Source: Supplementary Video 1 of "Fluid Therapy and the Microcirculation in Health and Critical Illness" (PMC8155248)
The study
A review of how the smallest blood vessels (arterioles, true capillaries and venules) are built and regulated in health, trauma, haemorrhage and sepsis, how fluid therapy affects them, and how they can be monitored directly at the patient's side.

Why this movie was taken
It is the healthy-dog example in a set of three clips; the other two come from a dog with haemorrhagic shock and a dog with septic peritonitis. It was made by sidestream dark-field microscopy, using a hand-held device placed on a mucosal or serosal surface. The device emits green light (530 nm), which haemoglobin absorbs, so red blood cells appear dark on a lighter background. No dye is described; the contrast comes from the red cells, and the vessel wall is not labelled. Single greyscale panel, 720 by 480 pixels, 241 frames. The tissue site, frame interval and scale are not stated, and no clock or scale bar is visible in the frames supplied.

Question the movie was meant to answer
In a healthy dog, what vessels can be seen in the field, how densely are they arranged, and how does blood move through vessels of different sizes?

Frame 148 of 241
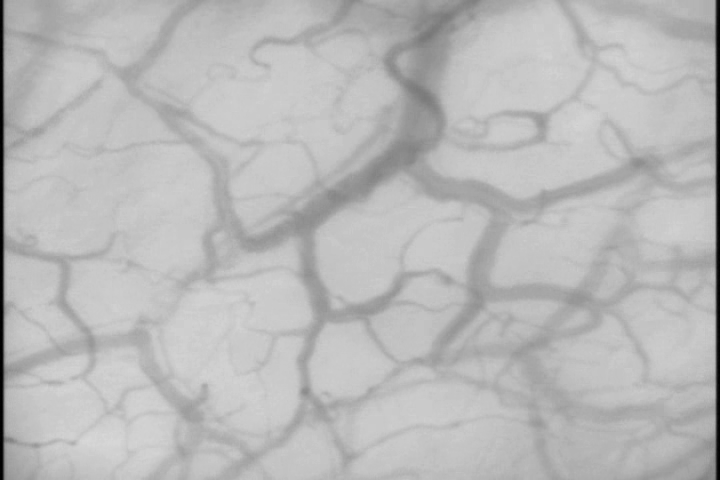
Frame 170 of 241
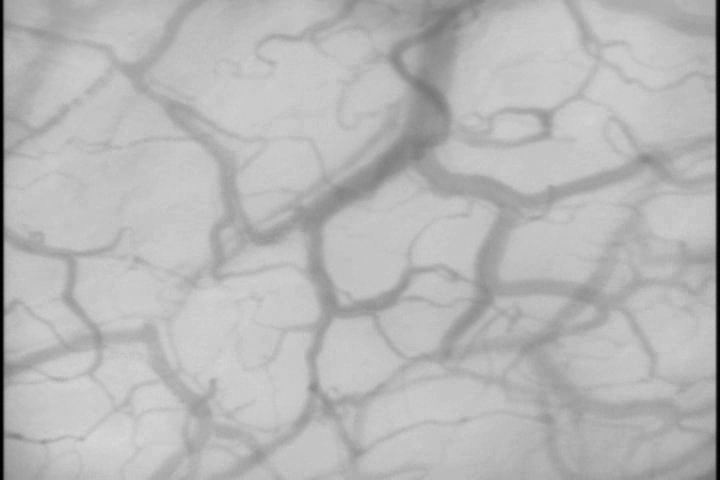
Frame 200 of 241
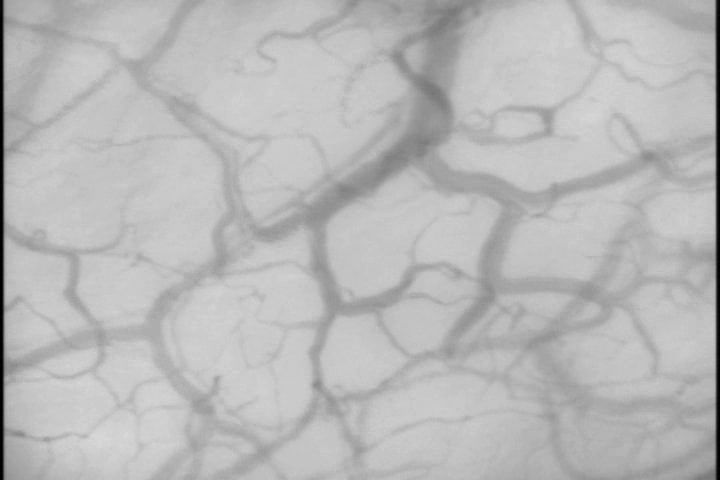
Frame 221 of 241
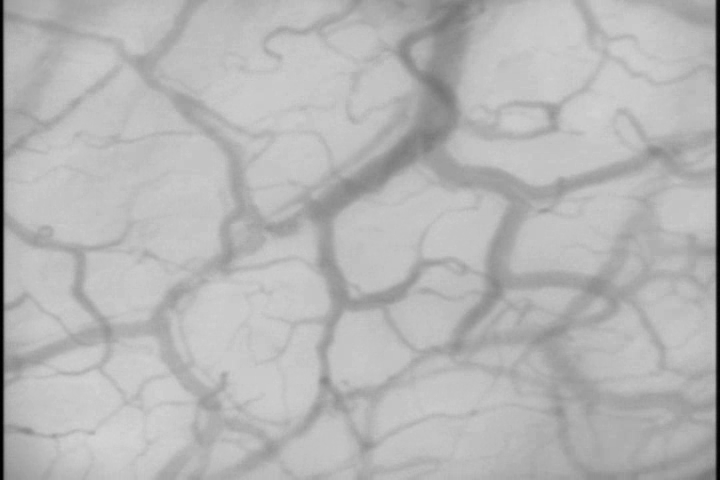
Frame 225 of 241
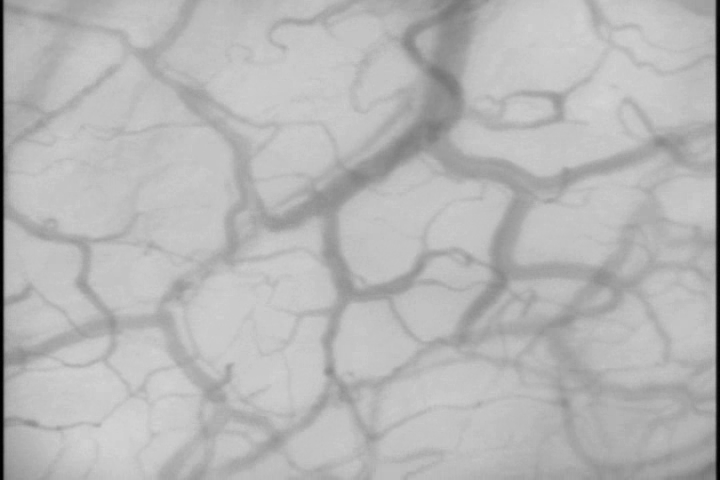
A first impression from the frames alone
Some route switches occur without a recorded tissue jolt, suggesting an intrinsic flow instability. Seen: switches near frames 82, 105 and 221 coincide with tissue movement. The first gap in the link (about frame 16), its drainage at 134 to 148, its refilling at 174 to 195 and the matching loss of cells from the elbow have no comparable jolt in the notes. The field does drift slowly throughout. Established: models predict that a redundant vessel joining two flow branches can be unstable or oscillate (PMC9270315). Inference: the link may lie near a balance point, so small changes in cell content or pressure tip it and movement is only one trigger. The summary's stress on movement may therefore be too strong.

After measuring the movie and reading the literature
Link vessel's flow shifts often lack jolts
In one healthy dog clip, a small vessel joining two larger ones filled, emptied and reversed, and four of its seven measured direction changes came without a clear tissue jolt; cell movement in it also rose and fell with a regular 17-frame pulse, probably the heartbeat, but the cause of the reversals was not tested.

The first reader saw a curved vessel in the healthy-dog clip fill and empty several times, sometimes without a visible jolt, and suggested that its flow is intrinsically unstable. I treated these as two claims. The tests that would settle the second, a clamped probe, an ECG trace and a longer recording, do not exist.

The observation holds for this one vessel. After stabilisation, the link is seen joining the trunk bend to the elbow of the broad vessel through a faint deeper segment, and fronts of red cells travel along it. Of seven measured direction changes in its lower part, four had no tissue step above one pixel in the preceding seven frames; three did. Near frames 16, 134 and 170 the largest steps are 0.6, 1.2 and 0.8 pixels, against 2.9 to 3.7 in the jolts, and at 134 the step comes after the change. Across 15 peaks of link change, preceding motion is no commoner than chance. Slow drift continues throughout, and pressure along the viewing axis is invisible. The matching loss from the elbow is strong in only one late episode.

What drives it is less certain. Vessel-free tissue brightens and darkens every 17 frames. In quiet stretches the amount of cell movement in the link is locked to this cycle (p=0.0015). Because the whole image pulses, I checked eight vessel-free paths: their beat amplitude was at most one sixth of the link's, and removing them left the lock (p=0.0095), although three of the eight were weakly locked. But the reversals themselves are not shown to follow beats: five of seven fall within four frames of one, where chance gives 53%, and simpler timing tests were not significant. In the septic dog, cells in one vessel path rocked both ways in 10 of 13 cycles of about 18 frames, with small tissue motion in the same rhythm. In the dog with haemorrhagic shock, a route changed slowly under an almost still probe, with no pulse lock.

I read the link as a vessel between nearly equal pressures: the pulse, probably the heartbeat, moves packets of cells, and slower unknown changes set the direction. Movement is one trigger among others, as the reader said. A self-driven instability is neither shown nor excluded; the nearest model (PMC9270315) works under steady driving. Heartbeat pulsation in small vessels is known (PMC12822393). The source review reports none of this. It is a neat but ordinary case.

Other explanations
1. Intrinsic red-cell/viscosity instability: 15%. For: 4 of 7 reversals without a step over 1 px; connecting vessel. Against: pulse-locked component; no repeated slow cycle in about 230 frames. Needed tests (fixed boundary pressure, haematocrit, diameters) cannot be run; not excluded.
2. Movement or probe pressure alone: 20%. For: 3 of 7 reversals follow steps over 1 px, including frames 89 and 220; drift continues in quiet periods; axial pressure is unseen. Against: no excess over chance at 0.8, 1.0 or 1.5 px; no significant relation with drift or shear.
3. Upstream supply change or vasomotion: 8%. For: Video 2 changes route under a still probe. Not testable: feeding vessels not identified.
4. Artefact of focus, codec or registration: 2%. Fronts travel for many frames; keyframe-like spikes about 90 frames apart; 8 tissue controls show far smaller beat amplitude. Macroblock ghosts near 134 leave 1-2 frames of timing error.

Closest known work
Nearest opened: PMC9270315 (keyword passages). Same: redundant vessel joining two branches, with a zero-flow state that can be unstable. Differs: a model with self-sustained oscillation under steady driving.
PMC12822393 (keyword passages): heartbeat-linked flow and diameter pulsation reaches small arterioles and venules in mouse brain. Same: pulse reaches microvessels. Differs: brain; passages read do not describe a link or reversal.
PMC2915944 (keyword passages): in handheld SDF, probe pressure can stop or slow venular flow. Same technique; no route switching.
PMC6750893 (keyword passages): red-cell distribution makes capillary flow fluctuate at bifurcations.
Left as new: only this case, a dog mucosal or serosal link vessel with jolt-free reversals and a pulse-locked component. Title and abstract searching is thin, and pulsatile or reversing microvessel flow is general knowledge.

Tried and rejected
Negative or weak: movement before link-change peaks, no excess at 0.8, 1.0, 1.5 px (p=0.81, 0.75, 0.74); drift and shear v velocity (p=0.21, 0.43); frame-difference beat signal v link, lag correlation p=0.26; peak-phase tests p=0.06, 0.14, 0.16; direction changes near beats, 5 of 7 at chance 53%. Elbow-link anticorrelation is absent before frame 165. The frame-difference beat signal was stronger in vessel-free tissue than in vessels, which raised the worry that the lock was leakage; the 8 control paths in a check make leakage an insufficient explanation, but 3 of 8 were weakly locked. The p values for pulse locking are not corrected for the choice among tests. Upper-link and right-limb velocities matched poorly and are not used. First affine tracking script gave no output and was replaced.

